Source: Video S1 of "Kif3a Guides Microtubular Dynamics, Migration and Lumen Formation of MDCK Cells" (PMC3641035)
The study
The authors use MDCK cells, a cultured kidney epithelial line, in which tetracycline switches on a short hairpin RNA against Kif3a, a subunit of the microtubule motor kinesin-2. They test what Kif3a does outside cilia, including in cells moving as a sheet.

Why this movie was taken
It belongs to the wound healing assay. Kif3a-i cells were grown to confluence for two days on collagen-coated dishes, without tetracycline (left, -Tet, Kif3a present) or with it (right, +Tet, Kif3a depleted). The monolayer was then scratched with a micropipette and filmed live. Both panels are phase contrast, with no fluorescent marker shown; the cell sheet is at the bottom and the cell-free wound area above it at the start. The clock (hh:mm), printed on the left panel, runs from 00:00 to 03:00 over 13 frames, so about 15 min apart if evenly spaced. Scale bar 50 µm in each panel.

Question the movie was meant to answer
How do the cell sheet and its edge behave after wounding, and does this differ between the two conditions?

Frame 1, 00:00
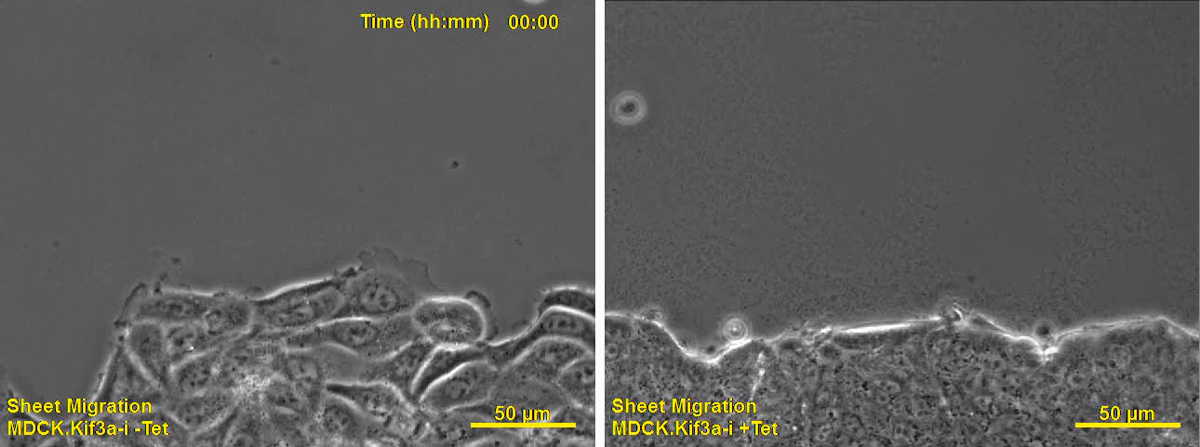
An MDCK monolayer is a sheet of kidney epithelial cells held together by cadherin junctions and anchored to collagen by integrins. Scratching it gives the margin cells a free side. In MDCK sheets generally, these cells push out actin-driven lamellipodia, grip the collagen and pull followers along through their junctions, while microtubules help steer protrusion and adhesion turnover. Kif3a belongs to the kinesin-2 motor that carries cargo along microtubules, so depleting it asks whether this motor also shapes how the sheet advances.

At the start of filming, the two sheets already differ. With Kif3a present, some margin cells have begun to protrude: one spreads a thin, scalloped lamellipodium onto the bare collagen, and its rounder neighbour has small dark ruffles. Cells behind them are individually outlined, many elongated, with visible nuclei and bright borders that suggest raised or loosened contacts. The Kif3a-depleted sheet is more continuous, its cell borders hard to make out, and it ends in a bright, fairly smooth rim with straight stretches and no broad lamellipodium. That rim is probably thick or retracted, perhaps under tension from a contractile actin cable, but phase contrast cannot show actin. Local density, scratch damage or time since wounding could also contribute, and one frame says nothing about speed.

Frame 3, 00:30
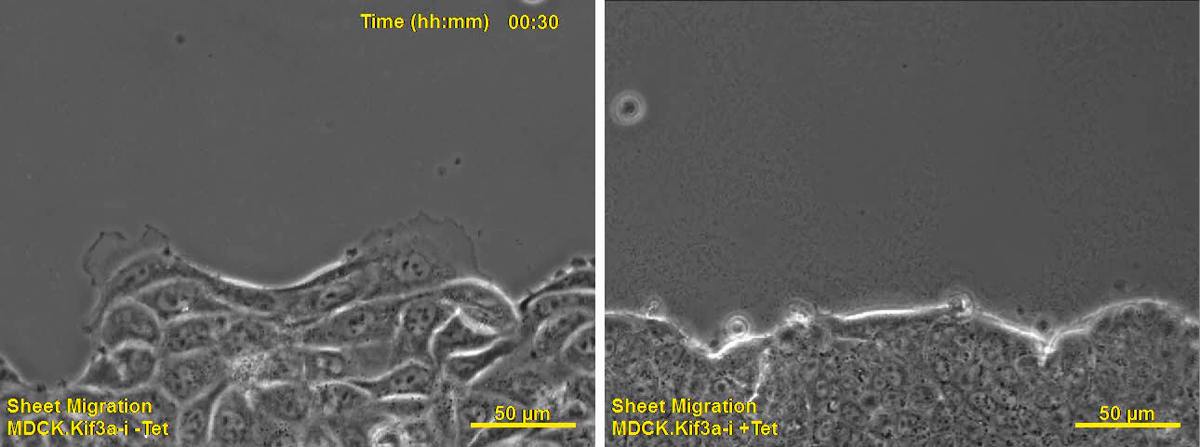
With Kif3a present, the sheet is now advancing, and traction at the margin appears concentrated in two leader cells, one at each end of this stretch. The first leader, beside a deep recess in the front, builds a broad, pointed lamellipodium where only a small protrusion existed. The second leader is the cell that had already spread: it enlarges its lamellipodium and pushes the front roughly 15–20 µm over the collagen, while its nucleus moves about 15 µm forward and as far sideways along the margin, so the whole cell is crawling. Between the leaders the cells narrow and the edge becomes a smooth concave arc, as expected if it is pulled taut between two anchored points. The second leader's rounder neighbour loses its ruffles and elongates along the margin. Cells behind shift forward and change shape while staying in contact, so this is collective movement.

The Kif3a-depleted edge gains about 5 µm on average: one lobe bulges roughly 8 µm into a smooth dome, while the adjacent notch stays put. Cells behind creep forward only about 2 µm per 15 min, against 4–5 µm in the control. Slow protrusion or weak traction could explain this, as could a denser sheet or contractile rim resisting it.

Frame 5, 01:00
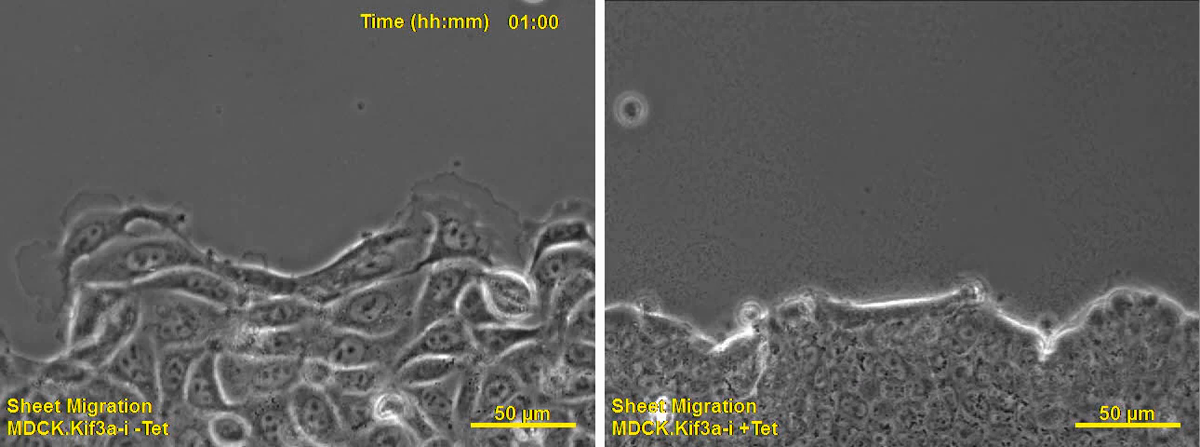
With Kif3a present, the leaders keep crawling and now turn outward, so traction spreads sideways as well as into the wound. The first leader's nucleus swings toward the neighbouring notch, and its new lamellipodium reaches out over collagen there. The second advances its front by nearly 20 µm, with its nucleus following, while a bright border develops along its rear side, probably a thinned or partly loosened contact. Its lamellipodium also closes in on a third margin cell that has begun to protrude, narrowing the cleft between them. The arc between the leaders moves only about 5 µm, but a small lamellipodium appears on it, so any tension there does not fully prevent protrusion. Followers keep pace and change shape, so the sheet remains joined.

The Kif3a-depleted sheet gains roughly 5 µm at its dome and straight rim, while the deep notch barely moves. Cells along the dome become more distinct, but none spreads a broad lamellipodium. Persistently weak protrusion fits this slow advance, though crowding or rim contraction could also explain it.

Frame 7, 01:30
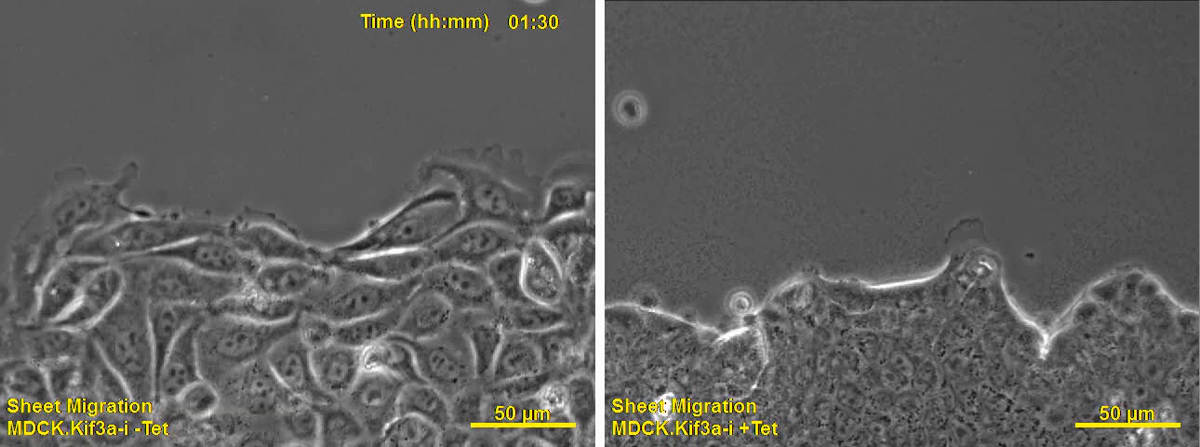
With Kif3a present, the cells between the leaders are catching up. The small lamellipodium on the arc has become a broad lobe that carries this stretch forward about 15–20 µm, probably because local protrusion now adds to the leaders' pull. On its other side, the first leader's sideways lamellipodium has spread until it covers the deep recess beside it, so this part of the front fills by spreading as well as by forward advance. The second leader's nucleus advances about 18 µm, so its body follows the lamellipodium. It also meets the third margin cell and closes the base of their cleft, enclosing the rounded, bright-bordered cell behind. A bright slit opens behind the arc cell, probably a strained or partly loosened contact, but its ends stay joined.

In the Kif3a-depleted sheet, a cell at the corner of the straight rim spreads the first clear lamellipodium, already small at 01:15. The tip gains nearly 30 µm and the body about half that, while the flanking rim bends into an arc, as if pulled. The dome gains about 7 µm; the notch barely moves. Depleted cells can therefore still build lamellipodia, and the deficit looks more like late or sparse initiation, although incomplete knockdown in this cell is possible.

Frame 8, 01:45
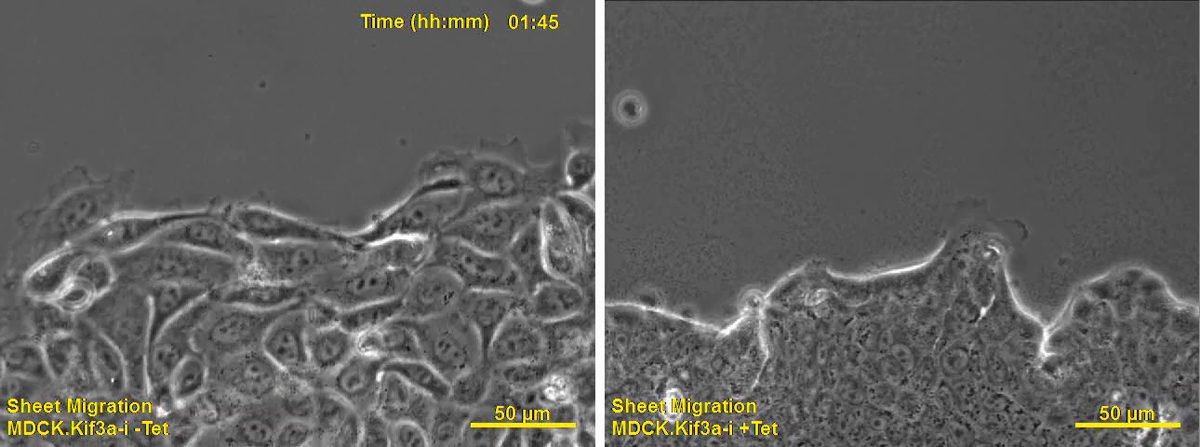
With Kif3a present, followers now move as fast as the second leader, while the first leader pauses: its nucleus gains nothing even though it keeps a ruffling front. Behind the second leader, nuclei several rows deep shift about 7–10 µm toward the wound, matching its own roughly 9 µm, while cells change neighbours' spacing and shape. This could reflect pull passed through junctions, active crawling by followers, or both. The enclosed bright-bordered cell stretches between them, its forward tip gaining nearly 20 µm. The bright rear border of the second leader largely fades, so that contact was probably deformed rather than failing. The slit behind the arc cell thickens but stays bounded. The arc lobe loses its ruffles and becomes smooth again, suggesting that protrusion there is intermittent.

In the Kif3a-depleted sheet, the corner leader broadens its lamellipodium sideways over the collagen; its tip and body gain roughly 8 µm. The flanking rim follows by about 6 µm, and a bright line appears behind the leader, probably a strained contact. The dome barely moves, but the two flanks of the notch now meet a few micrometres above its floor, so this recess begins to close from the sides.

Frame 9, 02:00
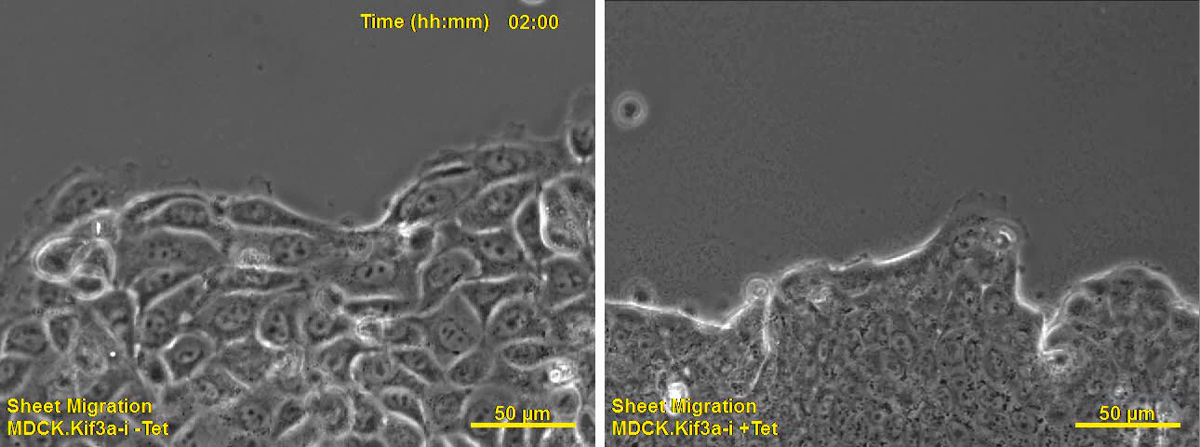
With Kif3a present, the whole sheet keeps flowing toward the wound, and the stretch between the leaders resumes protruding. Its edge advances about 8 µm and small ruffles return, supporting intermittent protrusion. The second leader's nucleus gains roughly 10 µm, and nuclei several rows behind it gain about 5–11 µm. Followers therefore still keep pace, but neighbours move unequally and reshape, with one becoming diamond-shaped, as expected if cells slip past one another without losing contact. The long bright border behind the second leader's trailing neighbour shrinks to a compact spot, so that contact probably tightens or one cell retracts. The bright-bordered cells behind the first leader look rounder, perhaps from compression or weaker spreading.

In the Kif3a-depleted sheet, the corner leader's tip gains only a few micrometres, while the flanking rim advances about 7 µm and straightens. The bright line behind the leader disappears, suggesting that any strained contact has recovered. Cells beside this leader are now catching up. The notch keeps its bright floor, but its flanks press together along a lengthening seam above it and shorten the open recess by another 2–3 µm.

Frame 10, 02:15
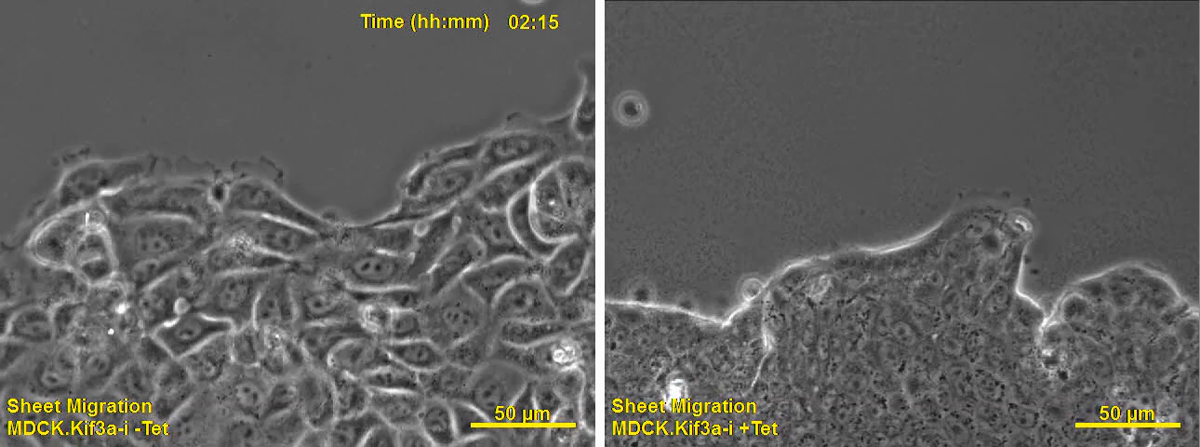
With Kif3a present, protrusion spreads along the margin. Ruffling lamellipodia now span much of the stretch between the leaders and carry its edge forward about 8–12 µm, so these cells crawl as well as being towed. The second leader's nucleus moves roughly 7–9 µm diagonally, away from the concave corner, while a two-nucleolus follower beside that corner gains only about 3 µm. The cells between them lengthen along the leader's path, and a thin process stretches along the edge without breaking, as expected if junctions carry the unequal pull. Deeper nuclei still gain about 8–10 µm. One follower bends into a crescent around the enclosed bright-bordered cell, while the bright cells behind the first leader become angular again, so their rounding was transient.

In the Kif3a-depleted sheet, the corner leader's broad lamellipodium shrinks to a low ruffled band as its body moves up behind a stationary tip. The flanking rim gains about 5 µm, while the dome has all but stopped and the open notch keeps its depth, so protrusion there is poorly sustained as well as sparse.

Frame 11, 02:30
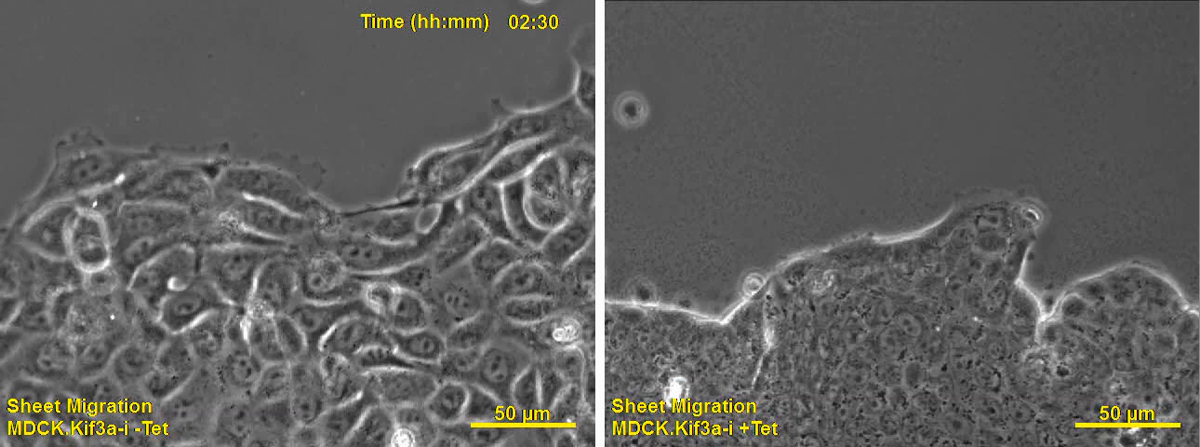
With Kif3a present, crawling at the margin is now filling in the front between the two leaders. The first leader spreads a pointed lamellipodium and gains roughly 10 µm, with its nucleus following about 6 µm. The stretch beside it advances by a similar amount and protrudes toward the concave corner. There, the two-nucleolus follower moves about 9 µm after lagging earlier, so the recess is being carried forward too. Deeper nuclei still gain about 8–10 µm.

The process running along the corner becomes darker and more sharply defined but holds, and beneath it a small bright-edged oval enlarges to about 15 µm long, perhaps a strained gap or a vacuole. The crescent-shaped follower straightens, so its shape responds to shifting neighbours. One bright-bordered cell behind the first leader rounds again, so that rounding recurs rather than being a single transient episode.

The Kif3a-depleted sheet barely advances: its leader keeps only a thin, low lamellipodium, while the dome and notch essentially hold, consistent with weakly sustained protrusion.

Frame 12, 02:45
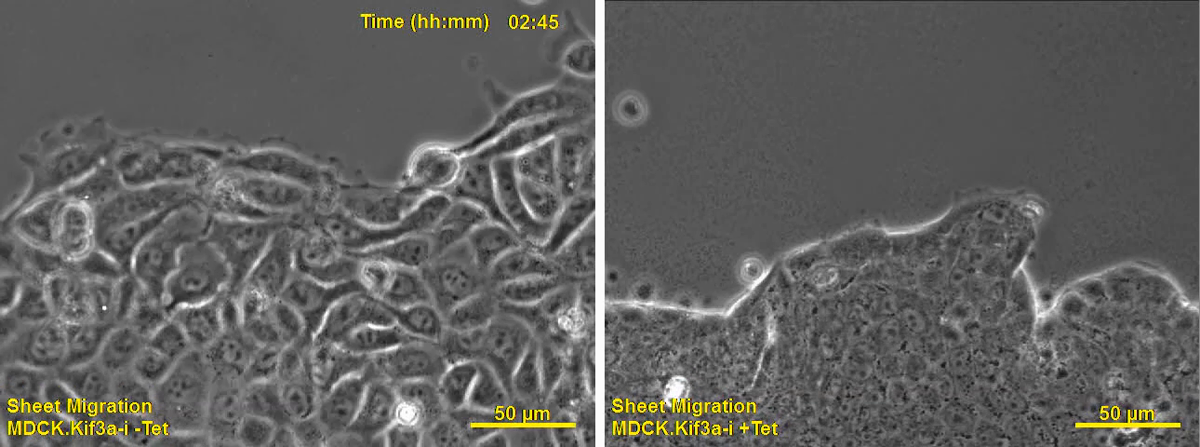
With Kif3a present, one margin cell beside the concave corner abruptly rounds up, while the sheet around it keeps advancing. This cell was long and flat, but is now a halo-ringed body about 20 µm across, still linked to its neighbours by dark strands. Entry into mitosis is a likely cause, since a cell then gives up most of its spread area, but I cannot resolve condensed chromosomes, so recoil after lost adhesion also fits. The front does not tear: the recess moves forward about 13 µm, a follower pushes a blunt end in behind the rounded cell, and the bright-edged oval is gone.

Several rows behind the first leader, the diamond-shaped follower fans out a smooth, scalloped apron about 30 µm wide ahead of its nucleus, which gains about 11 µm. This is probably a follower's own lamellipodium; in other MDCK sheets such cryptic lamellipodia extend beneath the cell in front [PMC8784505]. So some followers appear to crawl, not only to be towed. Deeper nuclei still gain about 9 µm.

In the Kif3a-depleted sheet, the leader's tip, dome and notch nearly hold position, while the flank and the cells behind creep only about 2–3 µm.

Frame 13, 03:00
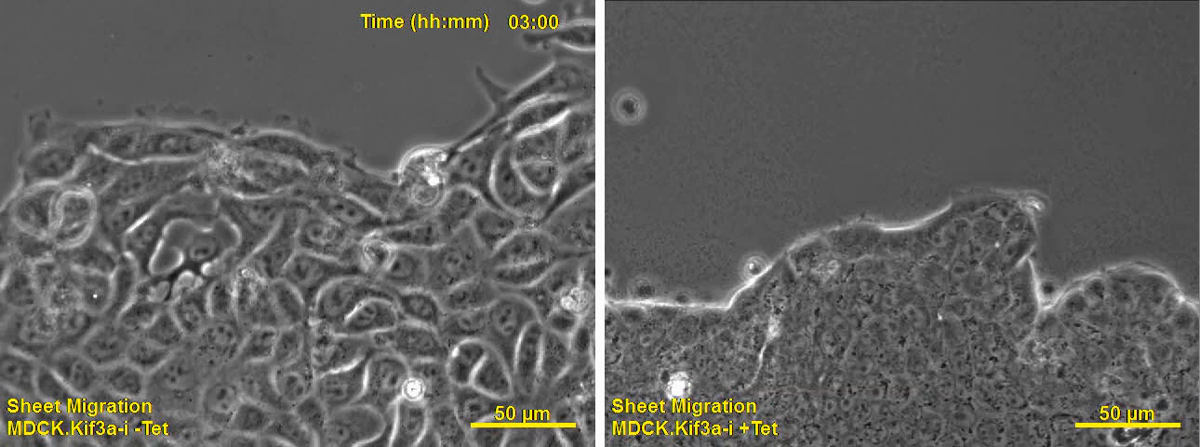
With Kif3a present, the sheet keeps advancing while its cohesion is tested. The rounded margin cell is now bright, with lumpy refractile clumps and a pale ringed body beneath. This makes blebbing and death a serious alternative to mitosis, although an uneven division is not excluded. Its neighbours stay closed around it and the recess still gains about 8 µm.

Behind the first leader, the follower with the apron surges ahead: its nucleus gains about 15 µm against roughly 8 µm for deeper nuclei, and smooth lobes now spread some 45 µm across around it. Dark strands and bright blebs mark its rear, as if contacts there were pulled open. Since a nucleus lies among the lobes, this looks like one fast, flat cell rather than an empty gap, though fluid trapped under it is possible. At the edge of the field, the third margin cell lies ahead of the second leader with bare collagen between them; any remaining contact may be out of view.

The Kif3a-depleted edge gains only 1–3 µm. Across these three hours its front advances about 33 µm on average against about 95 µm in the control, and its only obvious lamellipodium rose and then faded, so the difference lies mainly in sustained, widespread protrusion and follower movement, in this one field per condition.

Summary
A wounded MDCK sheet moves because margin cells extend actin-driven lamellipodia and grip collagen, while junctions link them to followers that may also crawl. With Kif3a present, two leaders set the pace until about 01:00, with a taut concave edge between them; the first then covered the recess beside it and paused, while the second travelled about 100 µm forward and nearly as far sideways. From 01:30 the cells on the arc protruded intermittently, and by 02:15 ruffling spanned much of the margin. Followers sped up from about 5 to 8–9 µm per 15 min, so the sheet flowed as a whole. The front gained about 95 µm on average in three hours (roughly 70–130 µm along its length). Late on, a margin cell rounded up (02:45) and a follower behind the first leader fanned out smooth lobes and surged forward (02:45–03:00).

The Kif3a-depleted sheet was smooth-rimmed and gained about 33 µm on average. One corner cell began a lamellipodium at 01:15, broadened it at 01:45 and had largely lost it by 02:15. This leader gained about 55 µm and its flank about 45 µm. The dome gained about 25 µm, nearly all by 01:30. The notch shortened by 15–20 µm, gradually, as its flanks met above its floor. Followers crept about 2 µm per 15 min throughout.

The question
Partly answered. The two sheets clearly behave differently in these fields. With Kif3a, many cells protrude and followers move with them (00:30, 01:30, 02:15); with depletion, protrusion is sparse and poorly sustained, and advance is about a third as far and uneven (01:30, 02:15, 03:00). In the last hour the stretch between the control leaders gains about 35 µm, while the depleted leader's tip is nearly still and its flank gains about 13 µm. Kif3a loss does not abolish lamellipodia or collective pulling. Related work reports that Kif3a depletion slows unciliated MDCK cells too, with microtubules entering a thinned lamellipodium obliquely [PMC4605505], which could explain protrusion that does not last; this movie does not show microtubules. The cause remains open here: there is one field per condition, the sheets already differ at 00:00, and density, scratch damage, the grainier bare surface or tetracycline itself could contribute.

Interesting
1. The depleted sheet's flank keeps moving and straightens after its leader's tip stalls (02:00–03:00). Junctions may still transmit force, leaving leader initiation or persistence as the weak step. Moderate confidence. Test with traction force microscopy, leader ablation and local Rac photoactivation; an RNAi-resistant Kif3a rescue would check specificity.

2. Before much movement, the depleted sheet has indistinct cell borders and a bright, smooth rim, whereas control cells are sharply outlined. Kif3a loss might tighten or thicken the sheet, or let more cells pack in. Low confidence. Count nuclei, measure height confocally, stain E-cadherin, actin and myosin, and compare density-matched sheets with a tetracycline-treated control line.

3. A control follower well behind the margin spreads a smooth apron at 02:45 and moves about 15 µm by 03:00, nearly twice the speed of deeper cells, leaving dark strands at its rear. It may be crawling on a cryptic lamellipodium, so followers would supply their own traction; a fluid blister is possible. Moderate confidence. Film mosaic membrane and actin labels with E-cadherin, and ask whether depleted followers make such protrusions.

